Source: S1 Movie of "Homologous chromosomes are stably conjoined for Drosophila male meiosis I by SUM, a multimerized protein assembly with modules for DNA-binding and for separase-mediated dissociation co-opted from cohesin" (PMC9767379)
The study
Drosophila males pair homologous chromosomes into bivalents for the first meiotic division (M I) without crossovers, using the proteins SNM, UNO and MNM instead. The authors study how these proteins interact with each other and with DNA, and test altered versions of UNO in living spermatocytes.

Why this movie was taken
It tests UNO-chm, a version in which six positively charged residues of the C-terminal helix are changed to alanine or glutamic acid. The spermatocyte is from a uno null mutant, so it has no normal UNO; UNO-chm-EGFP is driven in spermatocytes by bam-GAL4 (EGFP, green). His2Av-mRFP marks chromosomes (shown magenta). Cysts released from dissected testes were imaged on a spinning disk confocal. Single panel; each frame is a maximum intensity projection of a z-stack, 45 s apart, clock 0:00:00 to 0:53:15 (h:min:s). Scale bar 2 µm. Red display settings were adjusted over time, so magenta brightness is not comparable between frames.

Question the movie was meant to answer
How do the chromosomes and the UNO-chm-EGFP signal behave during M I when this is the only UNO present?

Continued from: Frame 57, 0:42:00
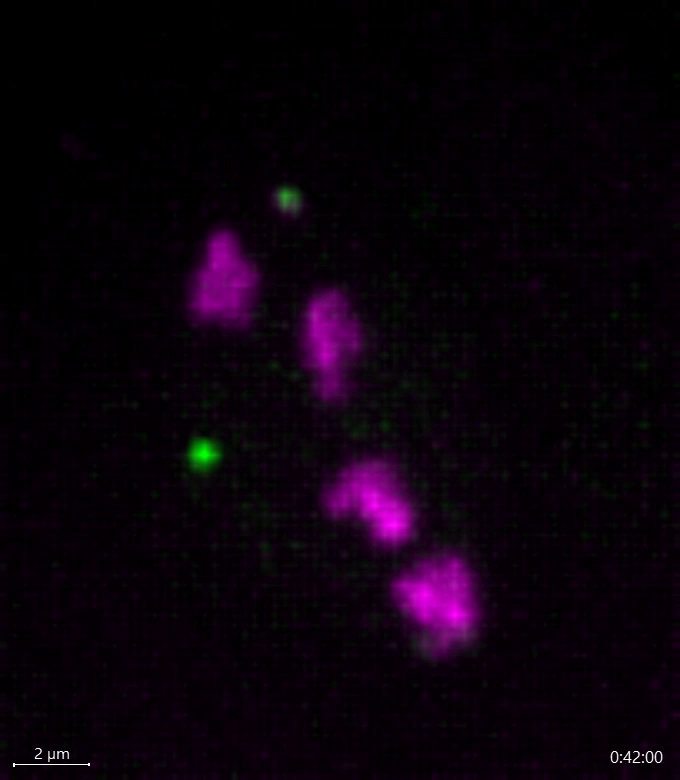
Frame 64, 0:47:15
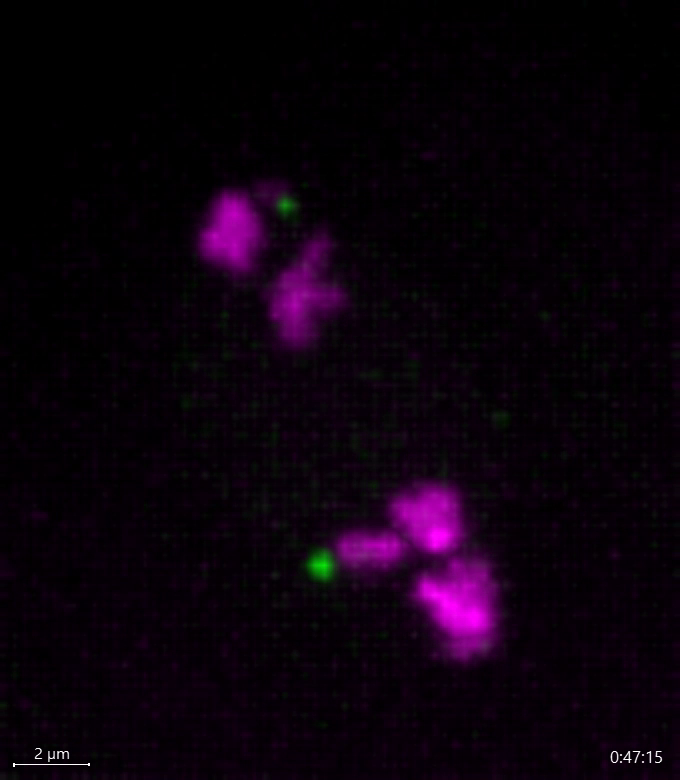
The cell enters anaphase I at the end of this interval. From 0:42:00 to 0:45:45 the chromosomes stay in two loose groups near the presumed poles, with the gap between them steady at about 1.5 µm. The gap then opens to 2.3 µm by 0:46:30 and 4.5 µm by 0:47:15, as both groups move poleward together. This is faster and more coordinated than the earlier spreading, so it is probably anaphase onset. Both UNO-chm-EGFP foci are still present, as expected, because in other work normal UNO begins to fade one to two minutes after poleward movement starts [PMC7529252].

Before this, the small lobe that lagged earlier detaches again from the middle mass, protruding at 0:43:30 and separate by 0:44:15–0:45:00, and ends as a rod beside it. It has no visible match on the other side. Relative to the large masses it carries most of the His2Av the whole faint patch once had, so it may be X or Y alone or an X-Y pair that never split. Two large masses lie toward each pole.

The bright focus moves in and stays within about 0.8 µm of the rod's free end from 0:45:00, sometimes touching it. My DNA-free reading is therefore less secure, though chance contact is possible. The weaker focus lies about 0.5 µm from its His2Av spot.

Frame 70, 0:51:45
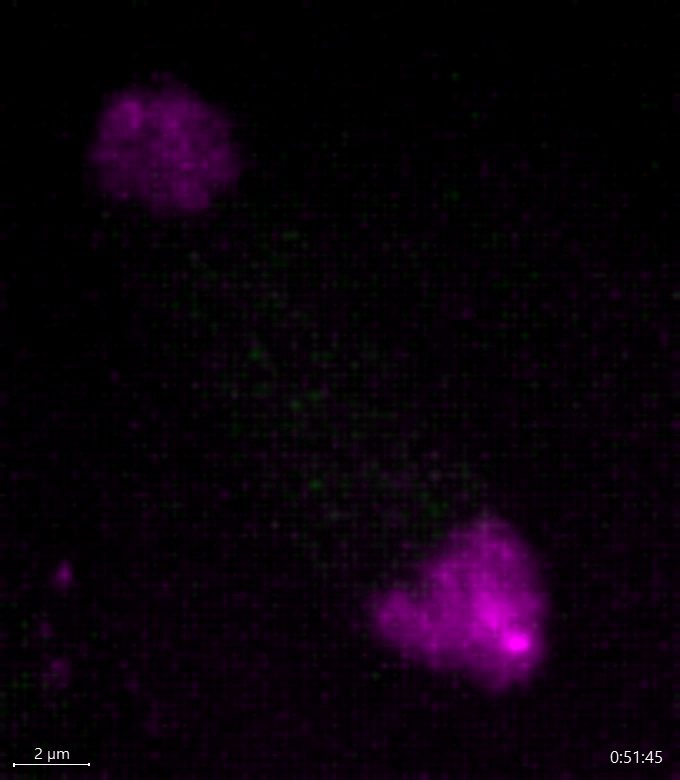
The cell continues through anaphase I into telophase, and UNO-chm is lost shortly after poleward movement began. The bright UNO-chm-EGFP focus collapses to faint remnants between 0:47:15 and 0:48:00. The weaker one fades by 0:48:45, the faint EGFP on the opposite dot goes too, and no distinct bright focus remains by 0:50:15. Loss at all these sites within about two minutes fits separase activation, and its timing resembles that of normal UNO [PMC7529252], so the mutant probably remains cleavable, although dispersal or focal drift could contribute. The separation of the last minute or so before this loss is therefore ordinary anaphase. The evidence against conjunction is that large masses had come apart and moved singly long before, while the foci were intact.

The chromosomes in each group merge from 0:48:00 and their outlines soften as chromatin decondenses, while the group centres move from about 9 to 14.5 µm apart, probably by spindle elongation as well as poleward pulling. One group rounds into a smooth, nucleus-like mass. The other is larger, with roughly twice the His2Av signal at 0:48:00, and still carries the rod as a side projection, with compact spots that are probably heterochromatin. Depth may exaggerate the difference, but it suggests unequal segregation; the rod's identity is unproven.

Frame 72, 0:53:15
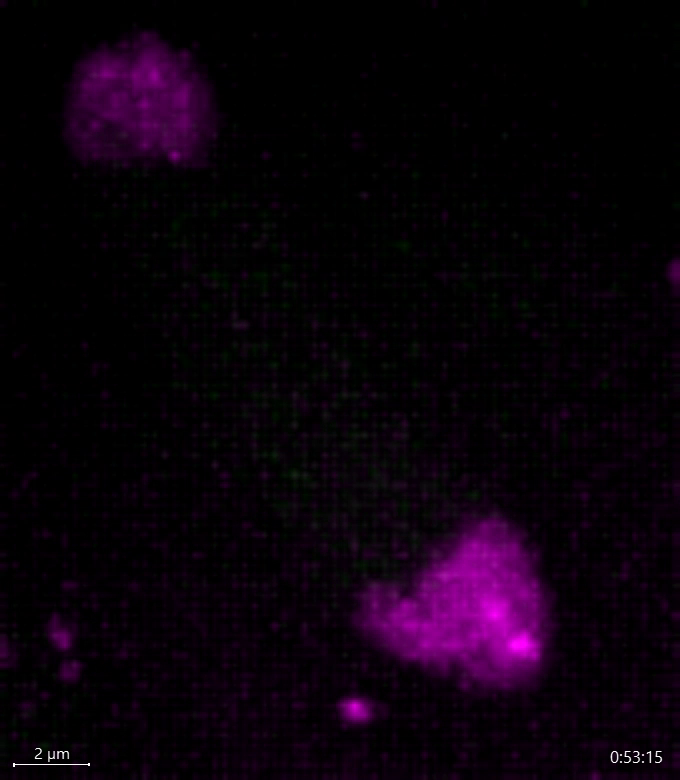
The cell continues telophase I, and the two chromosome sets are becoming separate, unequal daughter nuclei. Their centres move from about 14.5 to nearly 16 µm apart, almost entirely because the smaller group shifts outward, probably by continued spindle elongation. That group stays smooth and diffuse but flattens on its side facing the other pole, while the larger one keeps its side projection and compact, probably heterochromatic spots. The rod chromosome has therefore not been relocated to the other pole, supporting unequal segregation.

No UNO-chm-EGFP foci reform, so their loss looks lasting rather than focal drift, as expected if separase cleaved the mutant protein.

A small His2Av dot appears about 2 µm from the larger group at 0:53:15. Its sudden arrival fits drifting material, like the specks seen outside the nucleus earlier, better than a lagging chromosome, although a lost chromosome 4 is possible.

Overall, UNO-chm can form foci and probably be cleaved, but it apparently cannot hold the large autosomal homologs together. Whether X and Y also came apart is not resolved. The bright focus's lack of stable contact with chromatin suggests, without proving, that the lost charges help UNO bind DNA.

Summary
In fly males, SNM, UNO and MNM must hold homologs together until separase cleaves UNO at anaphase I, so that spindle tension can orient each bivalent. At 0:00:00–0:06:00 the prophase nucleus is sealed. UNO-chm-EGFP forms two foci, and the brighter one soon moves independently of chromatin. From about 0:06:45–0:07:30 soluble His2Av leaks into the cytoplasm as the nucleus opens. The chromosomes condense, gather and swing about, probably as microtubules capture them. At 0:19:30 two large compact masses and a fainter, probably sex-chromosomal patch are still seen. From about 0:22:30 a large mass splits, and single units then jump separately. By 0:35:15 they are strung along the presumed spindle axis instead of aligned on a plate, and by 0:42:00 two large masses lie toward each pole. Coordinated anaphase separation begins by about 0:46:30, and the UNO-chm foci vanish mainly at 0:47:15–0:48:45, which fits separase activation. The two groups, unequal in size, decondense in telophase and are nearly 16 µm apart by 0:53:15. Nuclear opening to decondensation takes about 42 minutes, against 35 ± 2 in controls and 53 ± 5 without UNO [PMC7529252].

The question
The movie gives a fairly clear answer for the large autosomes in this one cell: UNO-chm apparently does not conjoin homologs. Large masses come apart by 0:22:30–0:25:30 and lie scattered at 0:35:15, more than ten minutes before anaphase and with both foci intact. Cells lacking UNO behave similarly [PMC7529252]. Whether X and Y separated is unresolved, because the patch, and the rod probably derived from it, is only ever seen as one unit. The answer for the UNO-chm signal is partial. The bright focus is often 2–6 µm from resolved His2Av (0:09:00, 0:17:15, 0:21:00), so its chromatin binding looks weak or absent; in the companion movie of UNO-TEV-EGFP the bright dot stays within about 0.6 µm of chromatin from nuclear opening to metaphase, and the chromosomes form a compact plate. The weaker focus, by contrast, usually has a faint His2Av speck beside it, so some chromatin association may remain. The abrupt loss of both suggests UNO-chm remains cleavable. Projection, uncertain chromosome identities and a single cell prevent proof that lost DNA binding causes the failure.

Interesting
1. The bright focus travels several micrometres per interval away from resolved chromatin, yet persists until anaphase. UNO-chm may assemble into clusters without DNA, perhaps with SNM and MNM. I am moderately confident; it sits near the rod in the last minutes before its loss. Tests: label both partners, and use rDNA FISH to look for a hidden strand.

2. Both foci disappear within about two minutes, including the apparently DNA-free one, soon after poleward movement starts, as normal UNO does. Separase may therefore act on UNO away from chromosomes. I am confident of the loss, less so of the cause. Test: mutate the separase site in UNO-chm and see whether the foci persist.

3. A small His2Av dot with faint EGFP sits at one end of the chromosome array from 0:24:00, while the weaker focus, with its own tiny His2Av speck, ends near the opposite pole (0:42:00). These could be separated chromosome 4 homologs retaining some UNO-chm, but this is tentative, since chromosome 4 is usually too faint to see with His2Av-mRFP [PMC7529252]. Test: chromosome 4 FISH with a kinetochore marker, which could also show whether the 0:53:15 dot is a lost chromosome.

